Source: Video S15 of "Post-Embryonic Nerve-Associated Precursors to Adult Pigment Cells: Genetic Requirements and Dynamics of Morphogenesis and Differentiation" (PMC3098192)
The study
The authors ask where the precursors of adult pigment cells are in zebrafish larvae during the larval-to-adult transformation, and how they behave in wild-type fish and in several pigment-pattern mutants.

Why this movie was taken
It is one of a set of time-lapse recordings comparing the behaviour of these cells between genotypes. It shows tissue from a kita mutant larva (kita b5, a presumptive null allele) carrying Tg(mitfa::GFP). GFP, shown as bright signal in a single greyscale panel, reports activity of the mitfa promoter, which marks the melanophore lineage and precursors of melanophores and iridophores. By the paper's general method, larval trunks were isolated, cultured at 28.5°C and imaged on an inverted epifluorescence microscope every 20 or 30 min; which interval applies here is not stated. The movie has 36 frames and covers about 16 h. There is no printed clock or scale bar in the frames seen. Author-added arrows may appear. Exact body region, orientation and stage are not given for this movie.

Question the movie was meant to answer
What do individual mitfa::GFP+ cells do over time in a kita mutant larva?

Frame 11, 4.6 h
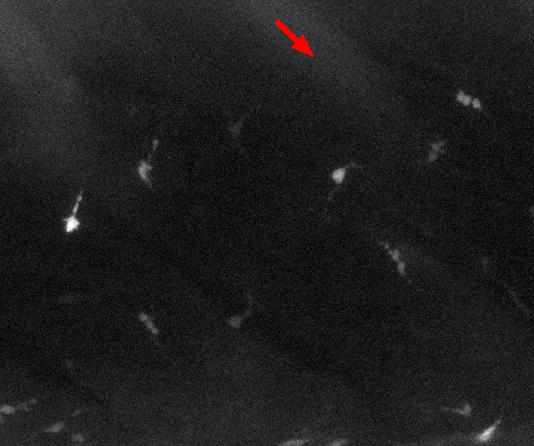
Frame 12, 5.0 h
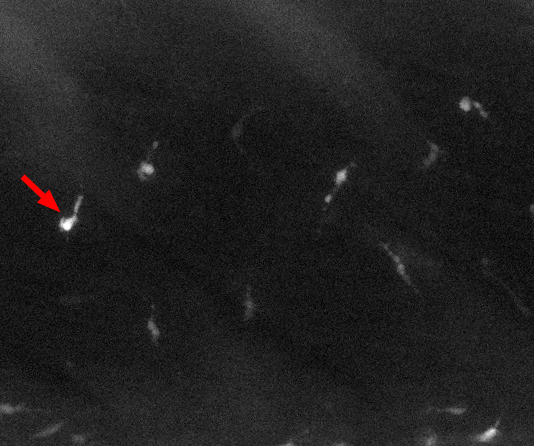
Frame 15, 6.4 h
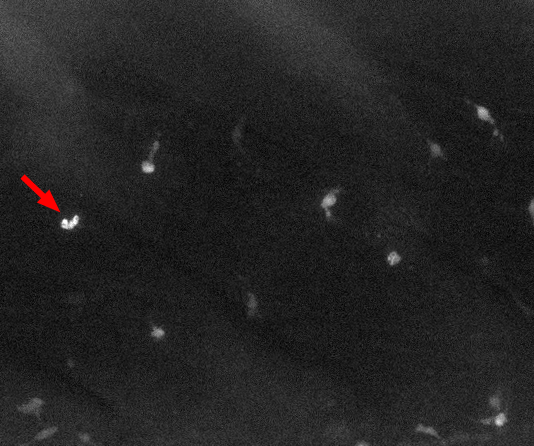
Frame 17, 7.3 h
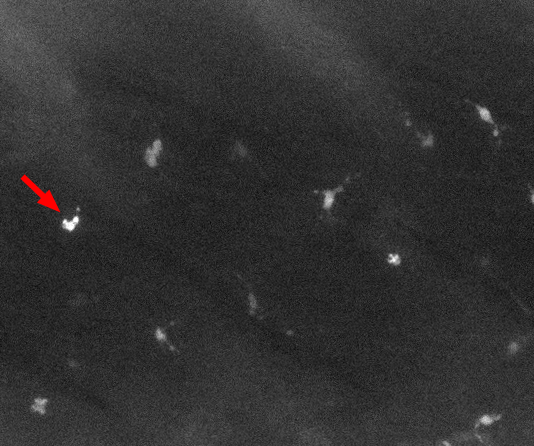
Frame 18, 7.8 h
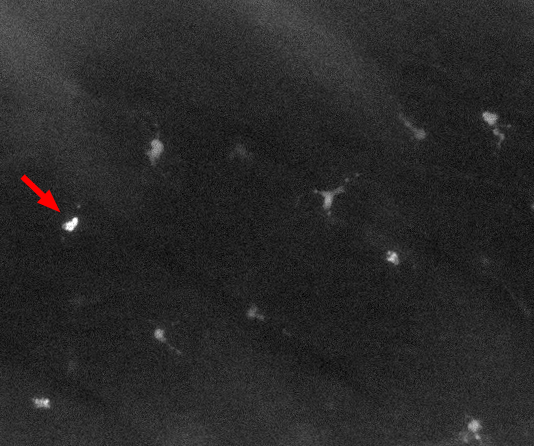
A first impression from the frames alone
A hollow fragment leaves the dying cell in a straight line at nearly constant speed, then disappears. Seen: the brightest cell fragments and one bright ring lies apart from it at frame 13. At frame 14 it has moved on along nearly the same line by about the same distance again, and at frame 15 it is absent. The remaining cluster stays fixed. Equal collinear steps are unlike drift or random jostling, and extrapolating back one interval returns to the parent cell. Inference: an unlabelled migrating phagocyte may have bitten off a piece and carried it away, which would mean that a phagocyte visited early yet left the main corpse for another four to five hours.

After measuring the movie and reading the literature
A dying pigment-cell precursor sheds one moving fragment
In one of four pigment-cell precursors that broke up and vanished in a kita mutant zebrafish trunk, a bright round fragment with about a fifth of the cell's signal was seen in two successive frames, further away in the second, and then not at all; what moved it cannot be told.

What cannot be tested comes first: this is a single-channel, single-plane movie at roughly half-hour steps, with no phagocyte label and no transmitted light. The claim that a phagocyte carried a piece away therefore cannot be settled here.

In kita mutants many mitfa::GFP+ precursors die, and Video S15 shows three of them fragmenting and vanishing. I counted four disappearing bodies, including one without an arrow. One of the four sheds a distant moving fragment.

That fragment is real. Between frames 12 and 13 the bright cell collapses into a cluster, and a round body holding about a fifth of its flux appears nearby. One frame later it is 27.8 px further away with the same size and brightness; in frame 15 it is gone. The tissue hardly shifts, and the step exceeds 99% of the automatic links in the movie. That it came from this cell is inferred from place, timing and flux.

The 'straight line at nearly constant speed' does not stand as a finding. Only one step was observed. Extrapolating back reaches the cell body, giving 32 to 38 degrees against 35. But a bright process on the upper side of the cell vanishes in the same interval, and its flux, 7,831, almost equals the ring's 8,250. If it was the source, the path bends by about 29 degrees. The flux match is also less telling than it looked, because the parent drops by 4,400-5,800 later with no fragment seen.

The hollow look is not special, since the third dying cell is ring-like too. The direction parallels the tissue grain in two windows I chose, but the whole-field orientation is weak. This fits a crawling carrier or passive channelling.

A phagocyte remains plausible. Fly macrophages keep moving with corpses, often share one, and acidify it in about 25 min; zebrafish skin macrophages drag blebs from living xanthoblasts. Against it, no carrier halo is seen, and the ring's flux does not fall before it vanishes. The other three bodies also vanish within one interval, so abrupt loss is not specific. I give phagocyte transport about 45%, and the reader's fuller story of an early visit with the corpse left for hours about 12%.

It did not repeat in 5 movies, but only one of those has a marked death, and there the pieces stay put. The paper's Fig 7E already pictures debris shifting between 20-min panels. What is left is one timed example of mobile debris, of low interest.

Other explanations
1. Passive displacement of a loose bleb in fluid or along a tissue plane: about 35%. For: step direction 35.2 deg matches background orientation in two windows that I chose (35.2, 34.2 deg) and a nearby parallel dark line (about 33 deg between (160,254) and (320,357)); defocus can make a ring; Fig 7E debris disperses too. Against: whole-field orientation coherence is low (0.12, 23.5 deg); the ring is beside the dark line, not on it; a satellite piece of the third dying cell stays about 12-20 px from its body for four frames.
2. Self-propelled fragment, for example a pinched-off process: about 10%. For: the upper process vanishes with matching flux. Against: round, no visible process.
3. Unrelated particle or cell crossing the field: about 8%. Against: timing and parent's loss.
4. Display or registration artefact: under 2%.
Disappearance itself has separate options that fit any carrier: quenching after uptake, leaving the focal plane, or loss from the explant surface.
Ring shape is not diagnostic: the third dying cell is ring-like too.

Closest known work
Nearest: PMC3098192 (source, opened in passages and figures): fragmentation, debris and loss, with displaced debris pictured; no mechanism or speed.
PMC7612538 (opened in passages): Drosophila macrophages keep moving during efferocytosis, several often clear one fragmenting corpse, uptake 5-7 min and maximal acidification about 25 min. Same idea of piecemeal removal; differs in animal, tissue and labelled phagocytes.
PMC7479939 (review, opened in passages): zebrafish skin macrophages nibble PtdSer-rich blebs from xanthoblasts and drag them. Differs: living cell, trailing filament, none seen here.
PMC10110399 (opened in passages): Langerhans cells clear axon debris in adult zebrafish scales; keratinocytes do so in larvae.
PMC4764569, PMC12491826, PMC11578469: abstracts only.
Left as new: one timed example of a fragment leaving a dying mitfa::GFP+ precursor by one 28 px step.

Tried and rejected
Stage drift. Noise or display artefact (raw pixels). Reappearance in frame 15. A halo or shadow of a carrier around the ring: none clear. Moving fragments at the other three disappearing bodies: none. Automatic search for compact bodies making large steps: recovered the ring in this movie plus one other pair, which I did not inspect; gave 14 unverified pairs in s019, 2 in s011 and an unusable 761 in s022, so no rate can be given. An earlier version printed nothing. A line fit to the dark groove jumped beyond x=330 and gave 22 deg; only the clean stretch is quoted.

